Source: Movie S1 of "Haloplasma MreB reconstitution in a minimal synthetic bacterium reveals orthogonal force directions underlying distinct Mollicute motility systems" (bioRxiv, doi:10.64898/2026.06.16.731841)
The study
MreB is a bacterial actin homolog that in most bacteria serves as a scaffold for cell wall synthesis. Haloplasma contractile, an early-diverging Mollicute in which no peptidoglycan layer has been detected, carries seven mreB genes. The authors put these genes, all together or in smaller sets, into JCVI-syn3B, a wall-less synthetic bacterium with a minimal genome derived from Mycoplasma mycoides, and examine the cells by light and electron microscopy.

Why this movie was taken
It is the basic comparison of the parental strain with the strain carrying all seven genes. Left panel, labelled "syn3B original": parental syn3B. Right panel, labelled "syn3B-Halo7": syn3B with the seven Haloplasma mreB genes integrated in its genome. Both are phase contrast, with no fluorescent marker. According to the methods, cells were in buffer with 0.5% methylcellulose in a tunnel slide, viewed with a 100x objective. The printed clock runs from 0.0 to 10.0 s over 301 frames (about 30 per second). Scale bar 10 µm.

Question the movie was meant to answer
How do the cells of the two strains compare in shape and in behaviour over these ten seconds?

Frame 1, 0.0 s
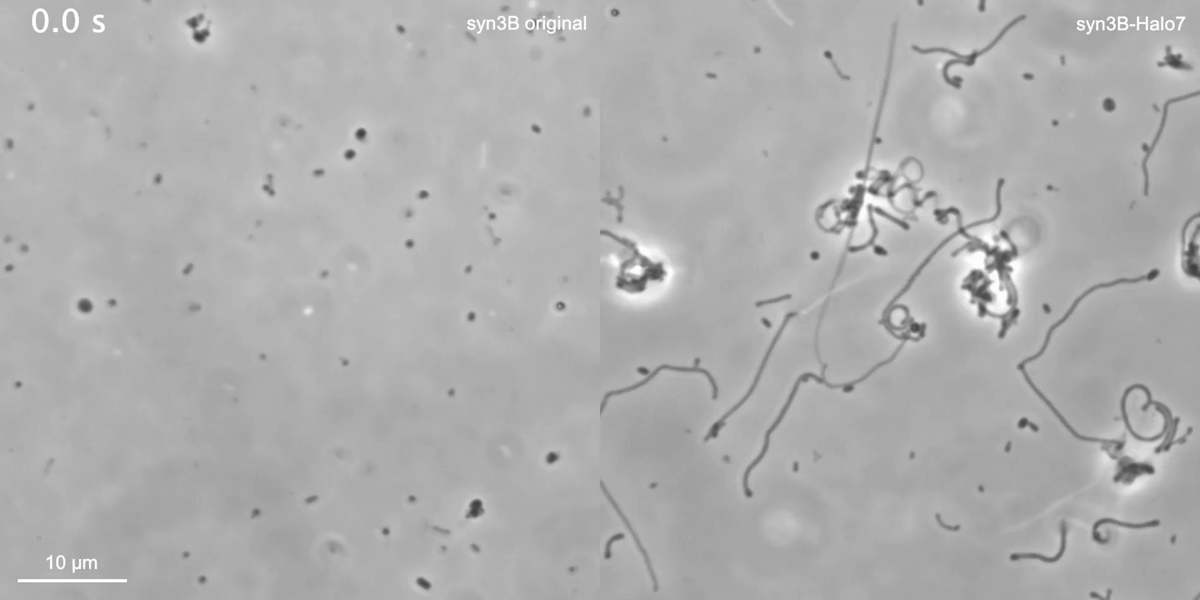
Parental syn3B is close to a bare minimum cell: a membrane around cytoplasm and a minimal genome, with no wall and no MreB to impose a shape. Its cells appear as scattered, mostly submicrometre dots and short ovals with a few small clumps, as expected where membrane tension and turgor round up a body with little internal scaffolding.

The Halo7 cells add seven MreBs. In walled bacteria, MreB polymerises with ATP, binds the inner membrane and guides wall synthesis. Here there is no wall to guide, so any effect on shape must come from the filaments acting on the membrane or cytoplasm more directly. In Spiroplasma, also wall-less, MreBs contribute to helical shape and swimming, so the experiment asks about movement as well as form.

Already the Halo7 population contains thin filaments, some more than 20 µm long, that run straight, kink sharply, close into rings about 2 µm across, or wind into a helix-like stretch between two clumps. Holding such curvature suggests internal stiffness or built-in bend, probably from MreB polymers. Small rounded cells persist among them, so the change is uneven. Phase contrast cannot show whether each filament is one cell or an undivided chain, and one frame cannot reveal active motion.

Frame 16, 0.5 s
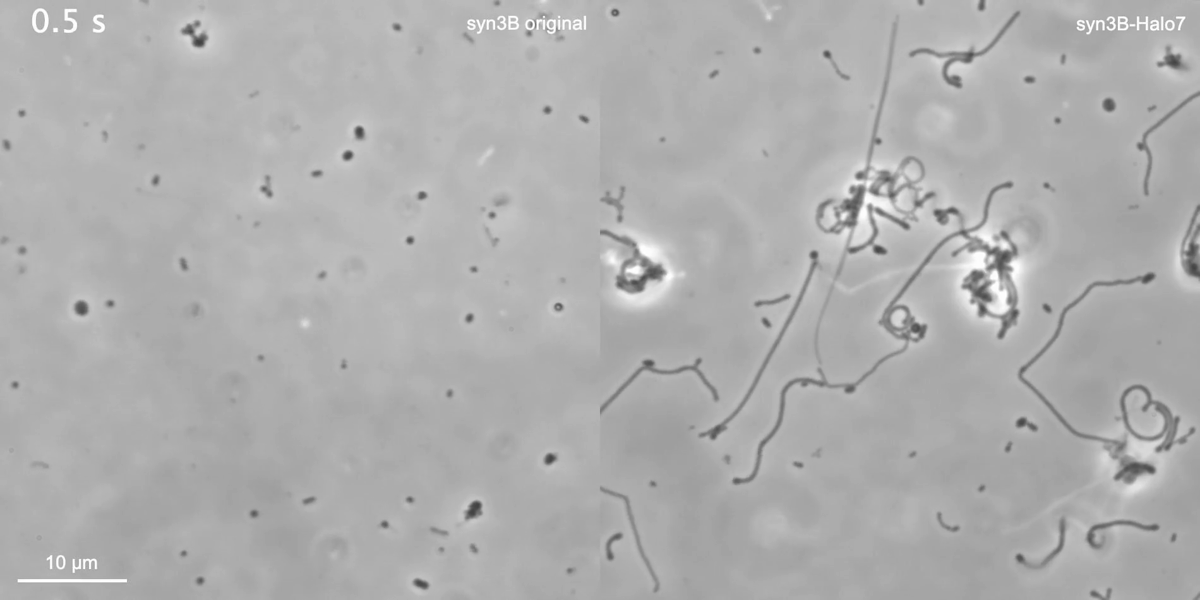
The Halo7 filaments are changing their own shape, probably because internal MreB polymers alter the bend or twist of the body and send kinks along it. The clearest case is a straight filament with a free tip. Within 0.1 s it forms two opposite bends about 3 µm from the tip, and one of them runs about 4 µm away from the tip by 0.5 s, roughly 10 µm/s, while the tip stays put. Another filament's straight, in-focus stretch lengthens by about 5 µm, far too fast for growth, while a sharp bend forms where it continues out of focus. A bend travelling along the cell would explain this, though part of the filament may also be tilting into focus. Elsewhere an L-shaped filament relaxes into an arc and free ends swing, each in its own way. Shared flow would not do that.

Parental cells only drift and reorient slightly with their forms unchanged, as expected from Brownian motion and weak flow. Small Halo7 cells do little more.

My earlier phrase "holding such curvature" needs amending: many bends are transient. ATP-driven MreB dynamics resembling Spiroplasma kinking are plausible, but phase contrast cannot show the polymers.

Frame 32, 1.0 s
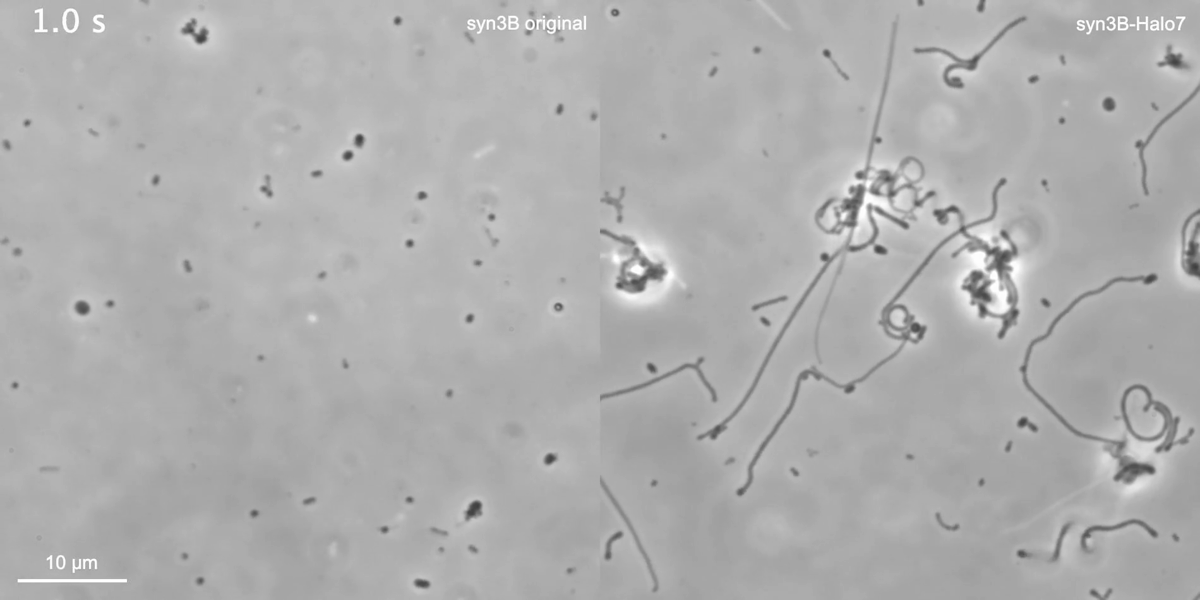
The Halo7 filaments keep moving bends along their bodies, and the long filament seen earlier now gives the best evidence. Its straight stretch extends several micrometres further, past a small round cell that was already lying there, until it reaches the upper clump; its sharp corner and out-of-focus continuation meanwhile retreat toward the neighbouring clump and fade. Its lower end stays lodged in a knot of small cells, so the body is probably not being pushed up from below, and the corner travels along it instead, though tilt into focus may still add length.

Several other filaments lose kinks: one wavy body largely straightens, two corners open out, and a long angular filament becomes a smoother arc, while a short curved one turns angular. Such opposite changes suggest local control, perhaps MreB polymers shifting bend or twist, although elastic recoil could drive some straightening. Rings in the clumps barely change, perhaps because they are stuck or stably curved.

Parental cells still only drift and jiggle.

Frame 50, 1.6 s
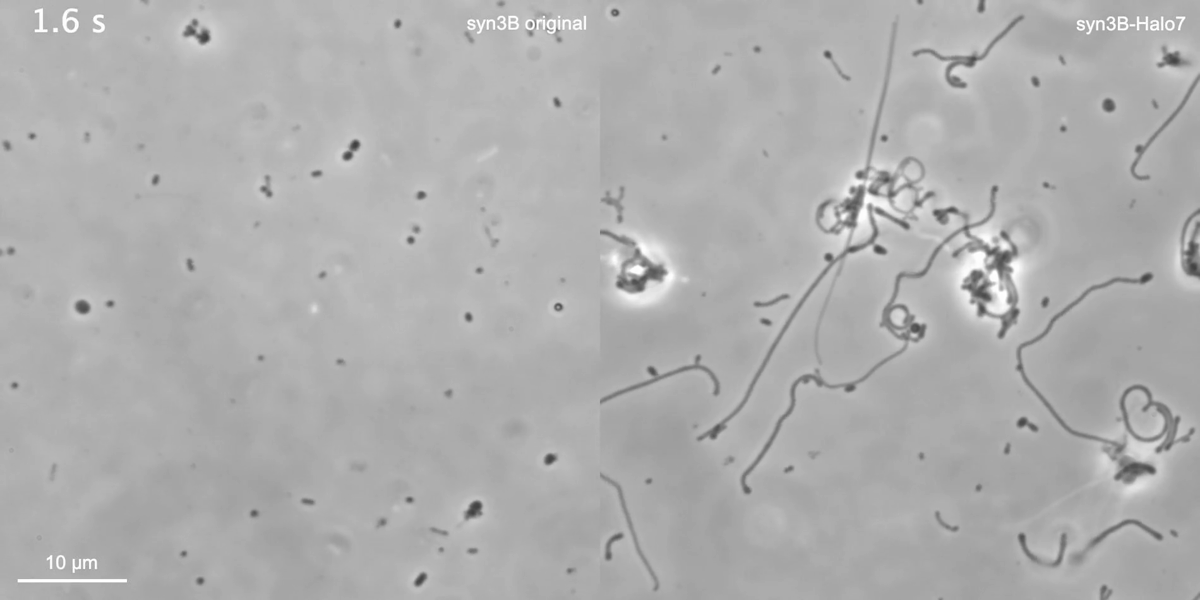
The Halo7 filaments now mostly gain bends, so relaxation alone cannot explain their motion: elastic recoil, which I kept open for the earlier straightening, would not by itself kink a straight body. The clearest case runs from a coiled cluster to a free end near the neighbouring clump. Its free end first curls over; then, within about 0.3 s, its straight stretch buckles near the coil into two opposite bends that sharpen into a zigzag while the free end uncurls. The bend nearest the coil moves outward by perhaps 1 µm, although the coil itself hardly changes.

Elsewhere a straight filament tip becomes a hook, a sharp corner rounds, an L-shaped filament becomes a U, and a long smooth filament turns wavy. Alternating bends could arise if internal MreB polymers switch curvature or twist segment by segment, probably at the cost of ATP, but compression between attachment points could also buckle a filament.

Parental cells again only drift and rotate, without bending.

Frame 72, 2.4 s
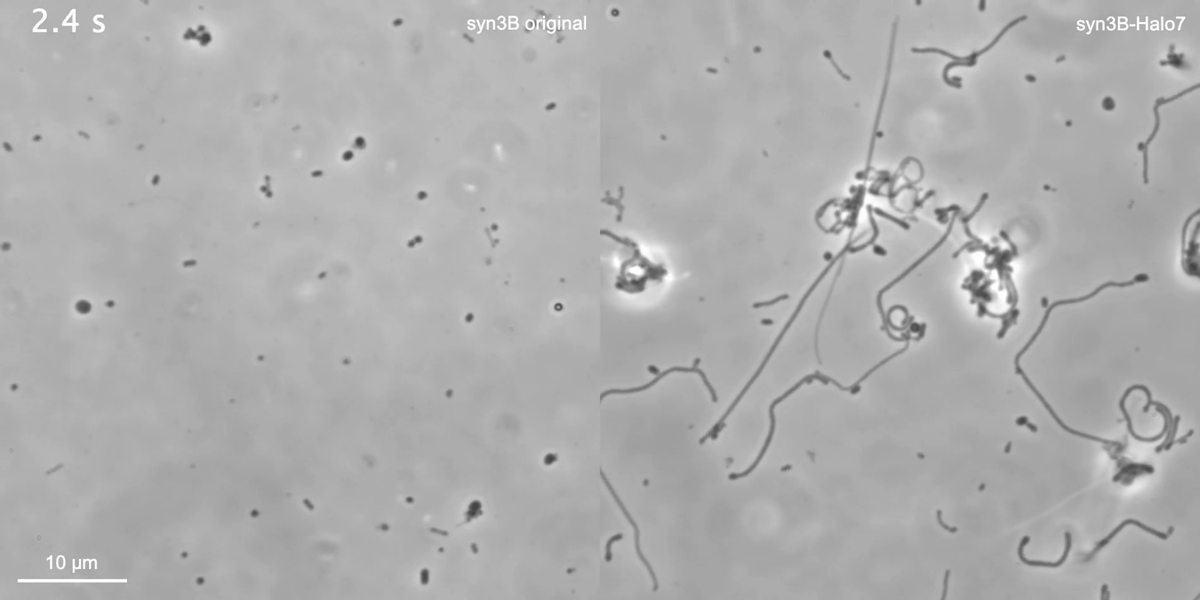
The Halo7 filaments now send kinks from one end toward the other, which argues against the static buckling I left open. In the filament rising from the coil, the zigzag runs outward about 5–6 µm in roughly 0.4 s, leaving a straight body behind it, then slows as it approaches the neighbouring clump. A fresh bend then forms beside the coil as the filament's outer turn begins to lift off the ring, which itself stays about 2 µm across. A second bend travels away from the same coil along the filament on its other side, and the long filament's kink runs down to its lower end, after which the body is straight.

In Spiroplasma, kinks travel at about 10 µm/s (PMC6244147) as boundaries between helical segments of opposite handedness (PMC8432965). The similar speed here suggests that MreB polymers switch state progressively along the body, though no handedness is visible. Repeated bends in viscous medium probably need continuing energy input. Filaments held in clumps bend without swimming away, but another, its rear out of view, enters the field tip first and advances about 2 µm.

Parental cells still only drift and rotate.

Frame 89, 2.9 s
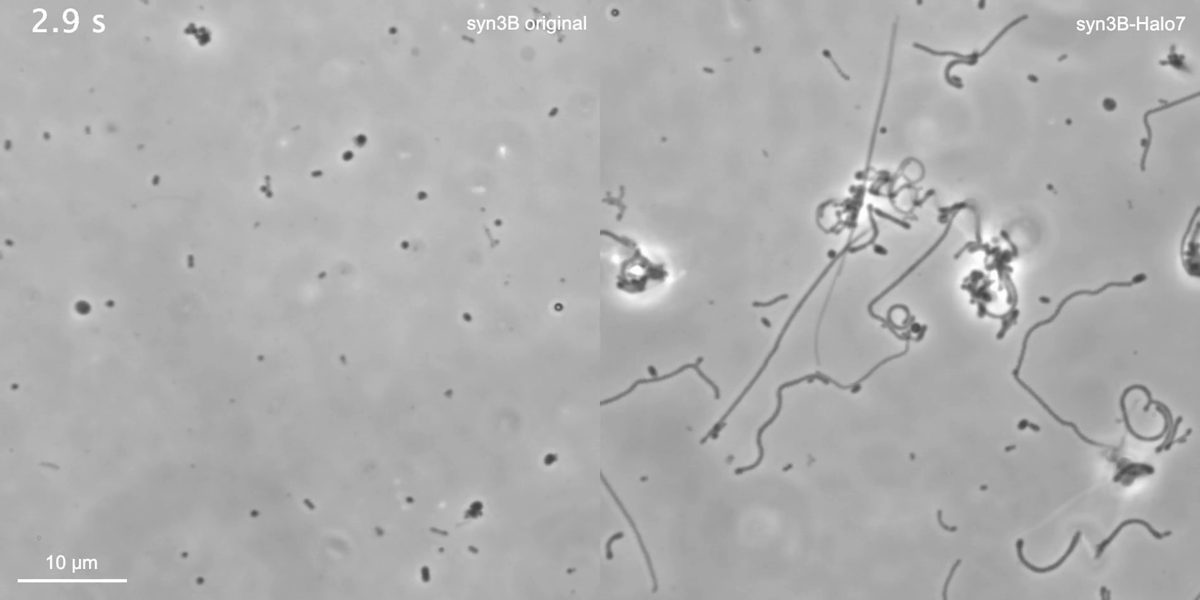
The Halo7 filaments can move bends in either direction. In the long filament beside the larger clump, which carries a small cell or bulge on its side, a bend appears beside the lower clump near 2.6 s and moves about 2 µm away from it, whereas the long filament's kink at 2.4 s ran toward its lower end. In the filament rising from the coil, the bend beside the coil slips back toward it by roughly 1.5 µm, and the straight stretch beyond lengthens. The retreat is slow, about 3 µm/s, whereas the free end folds from pointing away to hooking toward the neighbouring clump within about 0.3 s. A reversible change in MreB polymer curvature or twist could do this, but tension between the clump and the coil could also pull the bend back.

On the coil's other side, a new bend forms near the coil and the distal end becomes a series of alternating waves. A nearby U opens into a broad arc, and the bulge-bearing filament also opens its upper corner, leaving beside it a small cell that had seemed attached. Neighbours change independently, so control remains local.

Parental cells keep their form; one short rod turns about 90° without bending, as Brownian rotation would produce.

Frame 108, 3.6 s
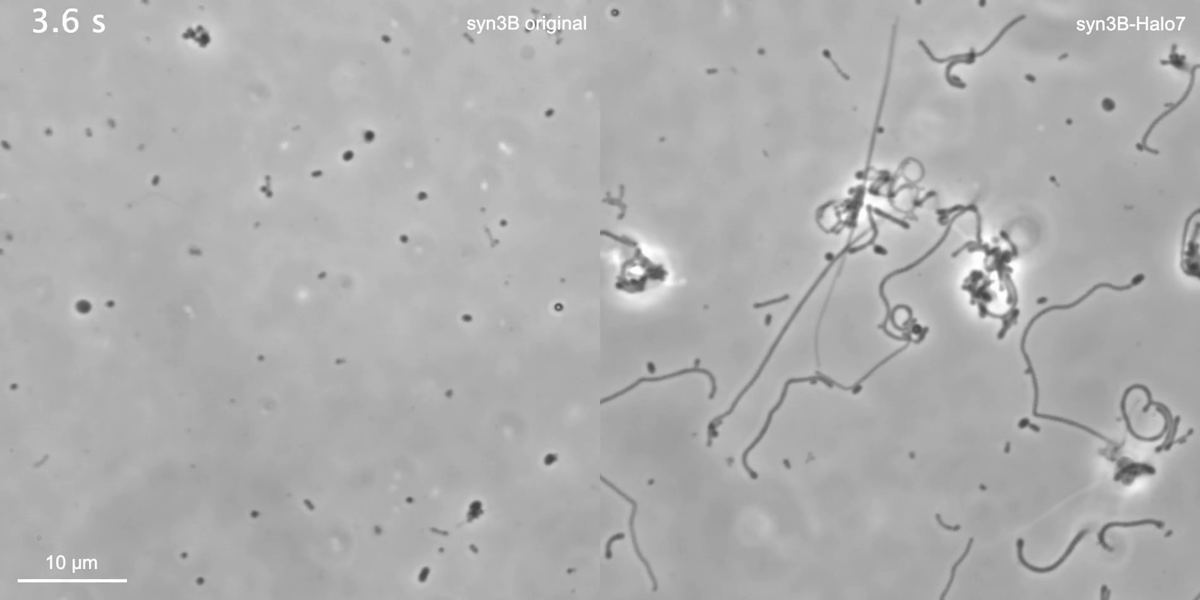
The Halo7 filaments now let two bends meet and merge on a body that itself stays in place. In the bulge-bearing filament, the corner leaves the bulge at 2.9 s and runs toward the lower clump, while the bend that arose beside that clump runs about 3 µm the other way. They merge near 3.3 s into one corner, which then slows; at 3.6 s it lies about 4 µm past the bulge, which has moved less than 1 µm. So bending passes from segment to segment rather than the body sliding, and opposing boundaries between MreB-set states could cancel in this way.

Another filament's corner travels about 3 µm to near its free end, turning the tip into a short hook. Compression between two anchors cannot easily explain this, which favours internal drive. A third, nearly straight filament gains a kink that advances at several µm/s.

Beside the coil, the retreating corner flattens by 3.2 s; a new corner appears about 4 µm farther out and creeps about 2 µm back toward the coil, leaving the filament S-shaped. The filament that entered tip first advances another 2–3 µm.

Parental cells still only drift and reorient.

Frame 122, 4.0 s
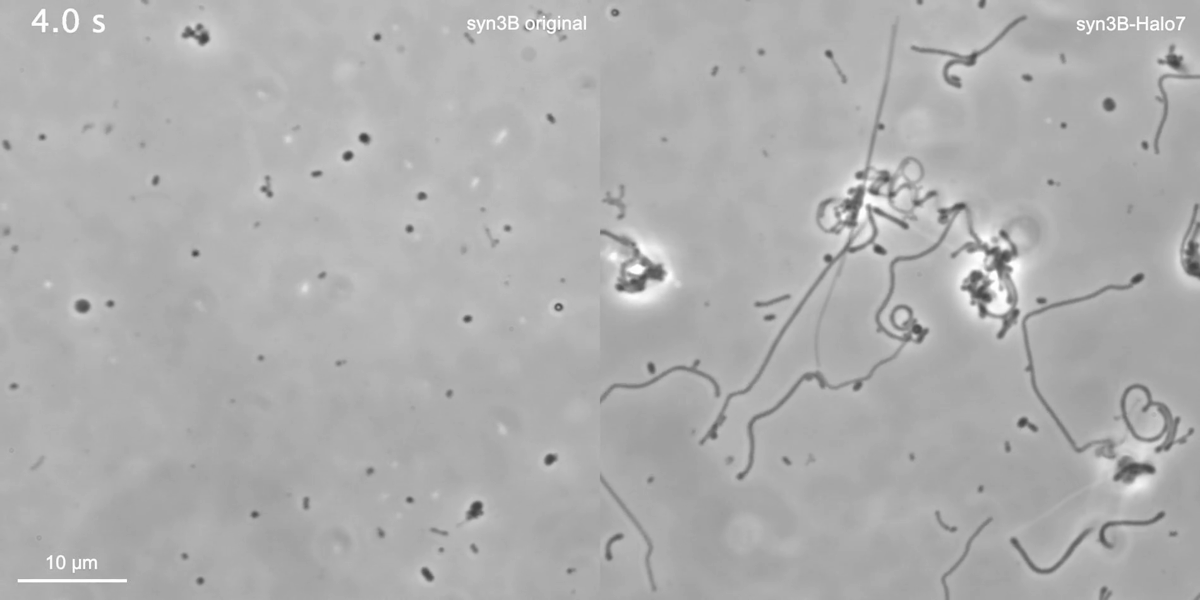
The Halo7 filaments can start a bend close to one end and move it inward. The long filament that runs from a knot of small cells past the upper clump was almost straight; within 0.1 s two opposite bends appear beside the knot, move about 2.5 µm away from it, then stall and soften. The part beyond them shifts sideways but stays straight, as expected if only the boundary segments change bend or twist, probably through MreB polymers. The knot keeps this end in place, so tension between attachments is not excluded here.

On the neighbouring filament, a tip hooked one way for 0.3 s swings over within about 0.1 s as a new corner appears roughly 5 µm back, resembling a switch between preferred shapes.

In the bulge-bearing filament, the corner left by the merger speeds up again and runs another 5 µm or so toward the lower clump, leaving a straight body and a small cell pair behind. Its upper arc meanwhile sharpens into a corner.

Parental cells still only drift and reorient.

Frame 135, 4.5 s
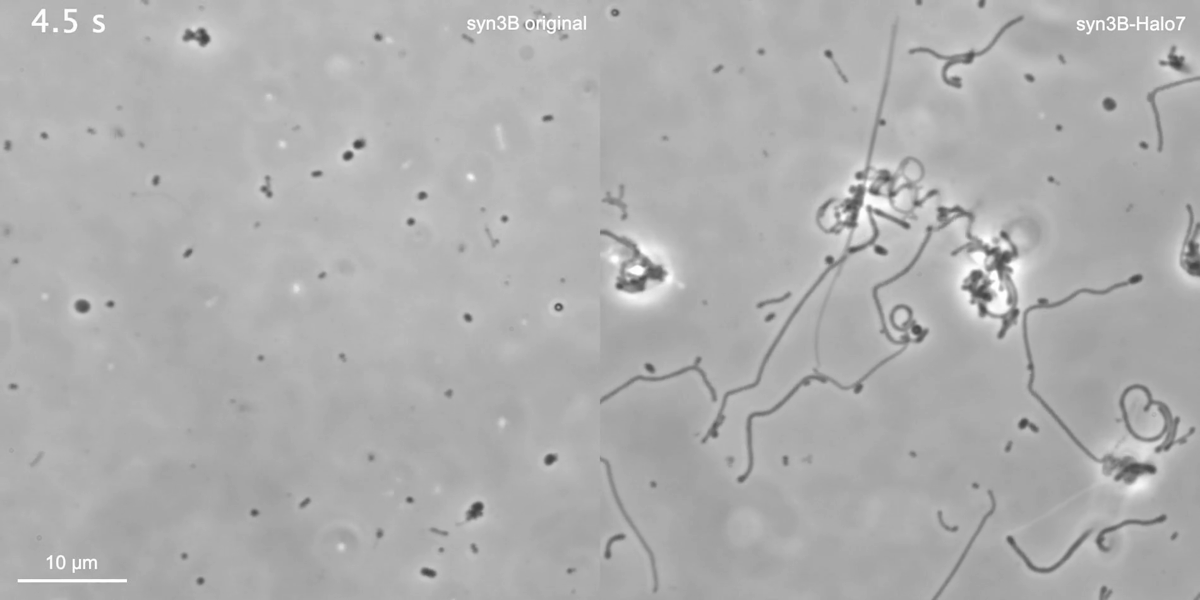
The Halo7 filaments run successive bends along one body. In the filament rising from the coil, the S-shape sharpens into two opposite corners. The leading one travels outward about 4–5 µm in 0.5 s, while the one nearer the coil, starting at a small bud on the filament's side, follows by about 3 µm, so the segment between them straightens and lengthens from roughly 5.5 to 7 µm. In Spiroplasma, kinks come in pairs about 0.26 s apart and run at constant speed (PMC6244147); here each boundary probably advances separately as MreB polymers switch bend or twist, although pull from the coil could hold back the rear one.

In the bulge-bearing filament, the lower corner finally runs into the clump as another bend sharpens just below the bulge, so a new cycle may be starting. The filament that entered tip first straightens, carries a short hook at its tip and advances a further 2.5 µm or so, making about 10 µm since it appeared near 2 s. Its other end is out of view, so straightening and sliding cannot be separated.

Parental cells still only drift and reorient.

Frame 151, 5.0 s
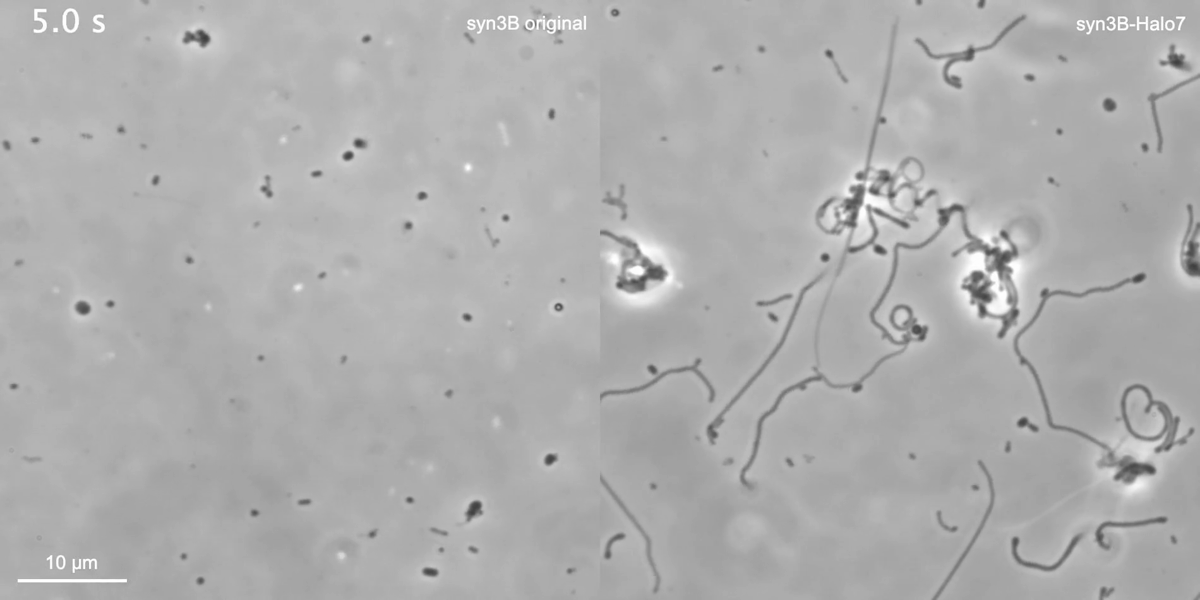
The Halo7 filaments now repeat their bending cycle, and the filament rising from the coil makes this clearest. The corner that led at 4.5 s runs into the knot of filaments beside the clump; the one that followed takes over as leader and advances another 4 µm. A third corner has formed at the same side bud, about 0.5 s after the last one left it, sharpens in place and then moves about 2 µm outward. MreB polymers probably switch bend or twist in sequence and are reset between rounds.

In the bulge-bearing filament, the bend below the bulge starts a new run, moving 3–4 µm toward the lower clump, while the upper corner follows by about 3 µm. The bulge shifts less than 1 µm, so this is again propagation along the body.

The long filament that passes the upper clump sends its lower bends into its knotted end within about 0.3 s and lies nearly straight; a fresh kink then appears near the upper clump. Its bends moved away from the knot at 4.0 s, so direction is reversible. The filament that entered tip first advances another 3 µm.

Parental cells still only drift and reorient.

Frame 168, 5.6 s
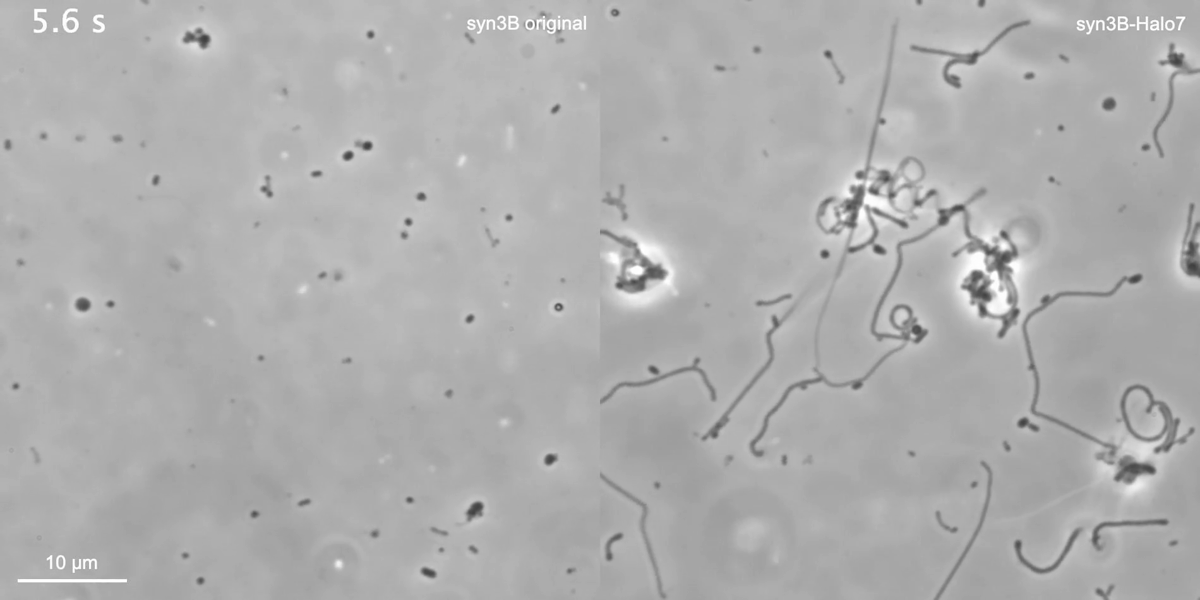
The Halo7 filaments can reverse bends mid-run, and two bends on one body can do so together. In the filament rising from the coil, the leading bend advances another 2 µm or so, pauses near 5.3 s, then slips back about as far, while the rear bend sharpens and also moves toward the coil, back to the side bud. Independent pacing, which I emphasised earlier, is therefore not a fixed rule. Linked MreB switching could reverse both, but so could a pull on the segment between them; the tip meanwhile swings past the knot into focus.

The bulge-bearing filament does likewise: both corners move about 2 µm away from the lower clump, mostly after 5.3 s, and the bulge shifts less. The run seen at 5.0 s is thus interrupted. The filament that entered tip first also stops advancing near 5.2 s.

Reversal is not synchronised across the population: the long filament that passes the upper clump sends its new kink about 4 µm toward its knotted end, developing into a zigzag.

Parental cells still only drift and reorient.

